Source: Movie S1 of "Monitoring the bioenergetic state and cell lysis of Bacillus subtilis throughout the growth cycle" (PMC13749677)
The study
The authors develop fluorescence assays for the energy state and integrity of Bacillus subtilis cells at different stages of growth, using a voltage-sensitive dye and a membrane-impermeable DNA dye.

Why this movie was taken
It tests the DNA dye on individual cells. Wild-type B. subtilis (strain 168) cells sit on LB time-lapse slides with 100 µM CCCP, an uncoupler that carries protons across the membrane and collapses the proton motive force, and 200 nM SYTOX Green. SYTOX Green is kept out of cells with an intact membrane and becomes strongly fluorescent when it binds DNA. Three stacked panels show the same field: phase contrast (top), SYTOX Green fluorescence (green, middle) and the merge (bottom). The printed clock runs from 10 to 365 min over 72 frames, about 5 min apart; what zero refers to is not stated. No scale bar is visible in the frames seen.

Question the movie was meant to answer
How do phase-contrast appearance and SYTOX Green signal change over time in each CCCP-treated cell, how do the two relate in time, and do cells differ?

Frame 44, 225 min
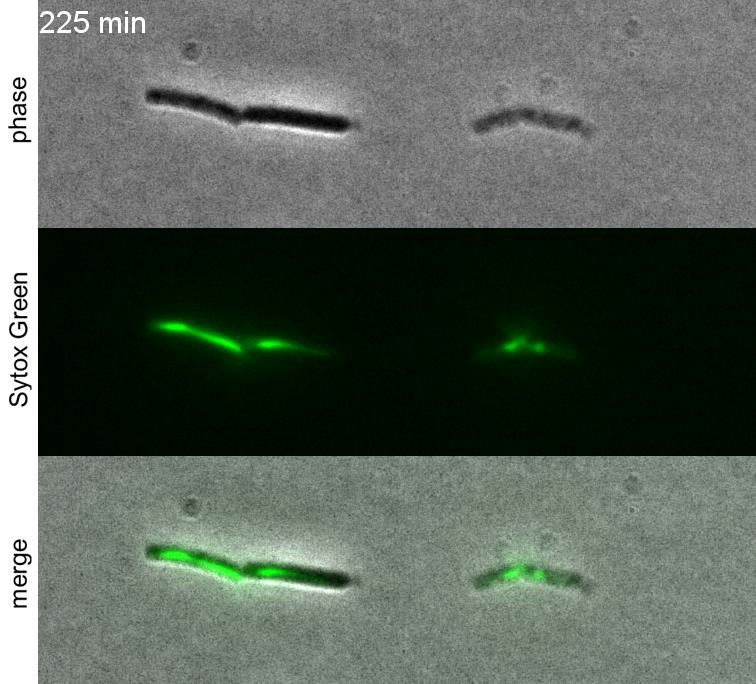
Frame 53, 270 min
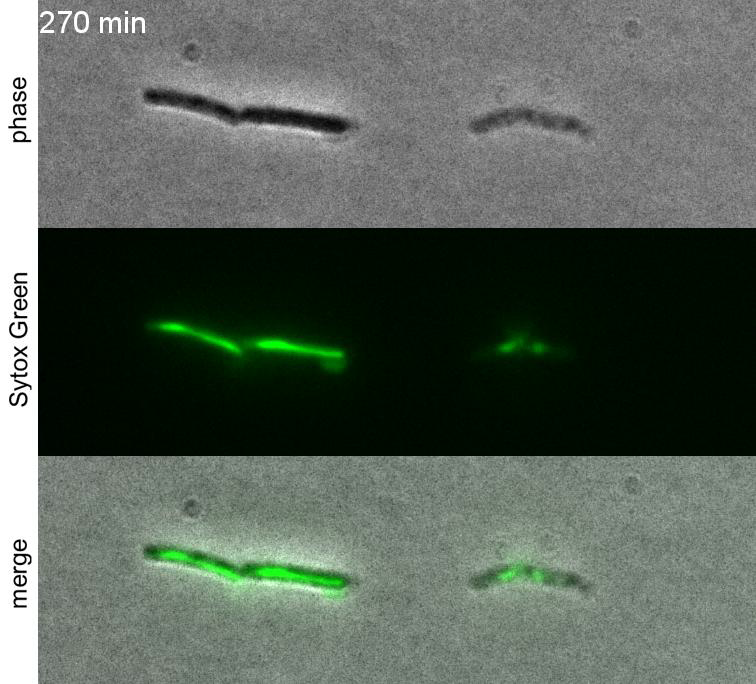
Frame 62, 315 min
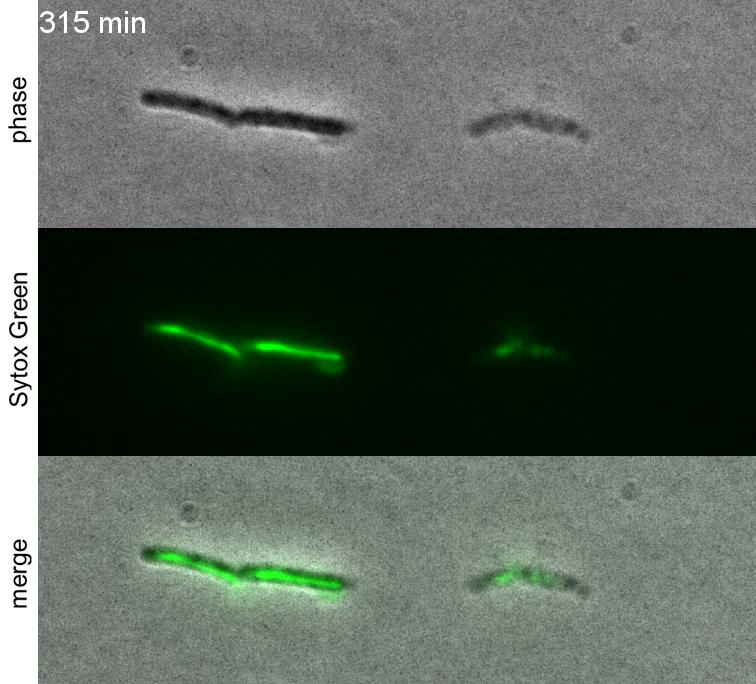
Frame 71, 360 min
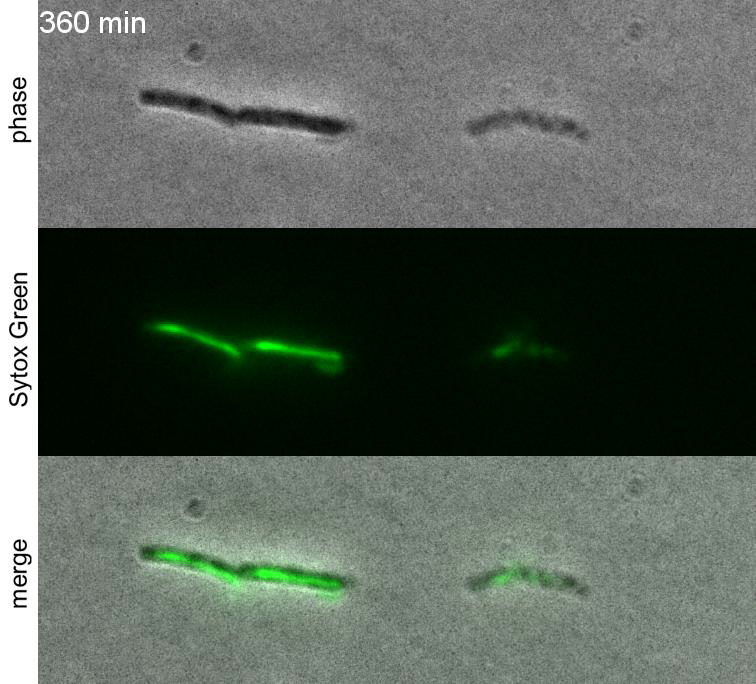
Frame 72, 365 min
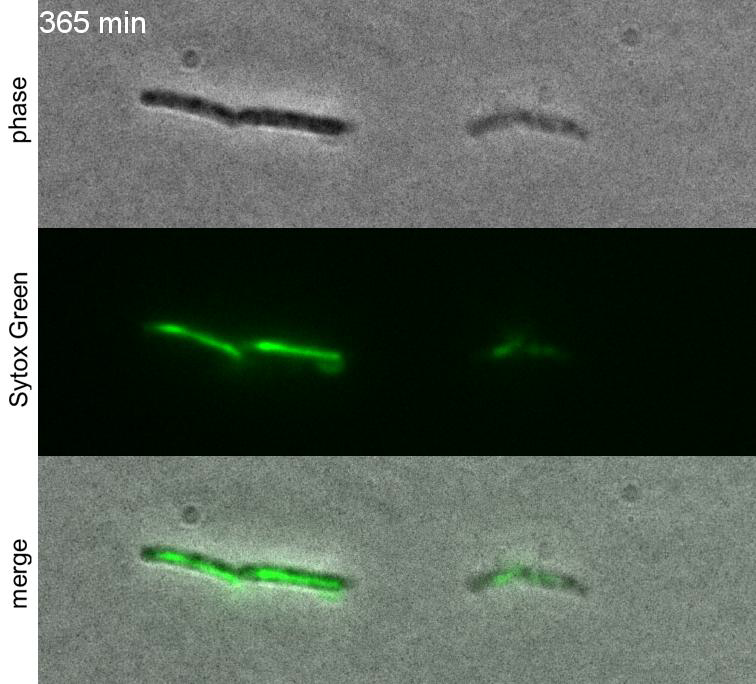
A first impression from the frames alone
Stable, rounded DNA-positive body parked outside the pole for about two hours. Frames show a dim, round-edged SYTOX Green body beside the outer pole from about 235 min. It grows for 10-15 min, then holds its size and place to 365 min, with a matching faint grey patch in phase. Freely released DNA should spread and fade, so this DNA is held somehow. Inference: it could be DNA inside extruded membrane or cytoplasm, a chromosome loop still anchored in the cell, or DNA trapped between cell and slide. The early stop in growth suggests the driving force ran out or the opening plugged. A DNA-filled protrusion would be a distinct way for a walled, de-energised Bacillus cell to fail. It is seen in one cell only.

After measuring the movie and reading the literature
DNA-stained blob stays beside a dying bacterium's pole
In one of three energy-poisoned Bacillus cells, a small round mass that stains for DNA bulged out beside the cell's end after the cell began to leak, filled mostly within about 20 minutes and then stayed in place for nearly two more hours.

What could not be tested comes first. This is one of three cells in one movie, with no membrane dye, DNase or z-stack, and the source's Fig. 1A was not supplied. What holds the body, and why it stopped growing, is therefore inference.

Bacillus subtilis without a proton motive force loses control of its wall-cutting enzymes and digests its own wall, as the source paper cites. The last of three cells to fail becomes permeable to the DNA dye at 225 min. Was the dim round body beside its outer pole real, and was it a DNA-filled protrusion?

It is real. At 230 min the nucleoid is bright but the flank is empty. A patch appears at the pole at 235 min, reaches about 330 pixels by 255 min and stays at 319-364. The same detector finds nothing on the opposite flank or at mid-cell in any frame from dye entry on. The edge is as sharp as the nucleoid's, so this is not stray light. The flank darkens in phase at the same place and time, beyond the general loss of halo. The whole body loses 1-5% of its signal over the last 90 min, while the nucleoid loses 15-20%; a small window on its core loses 18% from 250 min. Growth is mostly over in 15-20 min, but the body creeps along the flank until about 275 min.

The other cells do not repeat it. The bent cell has a diffuse lobe that fades as the cell's signal falls to about a third, and the left sister a diffuse smear. Two of three cells do grow a grey bud straight off a pole tip that carries almost no dye. In the last cell it comes in the frame of dye entry; in the bent cell it comes 40 min after. So budding has no fixed timing to dye entry, and material can leave a pole without visible DNA.

The best reading is that autolysis opened the wall near the pole and a cohesive portion of contents, with some chromosome, was pushed out. The first reader's premise that free DNA must spread and fade is weak: a chromosome is huge, may still be joined to the nucleoid and lies under agarose. A membrane-bounded protrusion and a trapped gel remain about equally likely.

The text read in the source reports DNA release and retention, not this body. The nearest opened paper shows dying, dye-positive B. subtilis pushing membrane through wall holes. What is left as new is one measured case of a lasting DNA-stained body after CCCP.

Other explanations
1. Membrane-bounded protrusion (about 0.4). For: smooth, sharp edge, even plateau, phase signal, stable whole-body signal. Against: the cell's membrane already passes SYTOX; it hugs the flank; no membrane dye.
2. Unenclosed DNA or cytoplasm gel, joined to the nucleoid or trapped by pad and glass (about 0.5). For: very large DNA need not spread away under agarose; it abuts the nucleoid; it lengthens along the cell; in culture supernatants the source found no DNA breakdown. Against: bare DNA should give little phase signal; the edge is sharp.
3. Out-of-focus light from the nucleoid (<0.03). Against: absent at 230 min with a bright nucleoid, one-sided, as sharp as the nucleoid, phase partner.
4. Drift, bleaching or repeated frames (<0.02). Drift is a few pixels and corrected, no identical frames, null detector zero.
5. Mostly RNA or other dye-binding material (about 0.05). Not testable here.
'Force ran out' and 'opening plugged' cannot be told apart, and the residual lengthening to 275 min weakens any abrupt stop.

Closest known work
Nearest: PMC5589764 (Toyofuku 2017, opened in passages). Same: B. subtilis 168, LB pads, SYTOX Green, dying cells push membrane through wall holes that 'rounded up and eventually detached', and extracellular DNA is marked. Differs: prophage endolysin or untreated cells, not CCCP; the passages read do not describe a body itself stained for DNA that stays in place for two hours. Its figures and movies were not viewed, so such a body could be in them.
PMC7532143 (opened). Same: structures extruded only from dying, SYTOX-positive B. subtilis; SYTOX fades as DNA is lost. Differs: thin tubes.
PMC10865782 (opened): polar blebs and ghosts, but E. coli, phage and EDTA.
PMC5343580, PMC11317493, PMC13729185 (opened): lysis or depolarisation in B. subtilis; no such body in the passages read.
PMC3565739 (abstract only): theory of membrane protrusion through wall holes.
Left as new: the timing, size and persistence of one DNA-stained body after CCCP, and SYTOX-poor buds at pole tips in two cells.

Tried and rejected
Out-of-focus ghost: rejected (null windows). Body in all three cells: not found; 1 of 3. First apex profile used the wrong columns and was redone. My first version said the body fades no faster than the nucleoid by peak; that depended on window, and a check replaces it: the whole body is steadier than the nucleoid, but one core window loses 18%. A bud tied to the moment of dye entry: holds in the sister, fails in the bent cell, which buds 40 min later. Transfer of DNA from nucleoid to body could not be measured (saturation). Fig. 1A could not be opened.

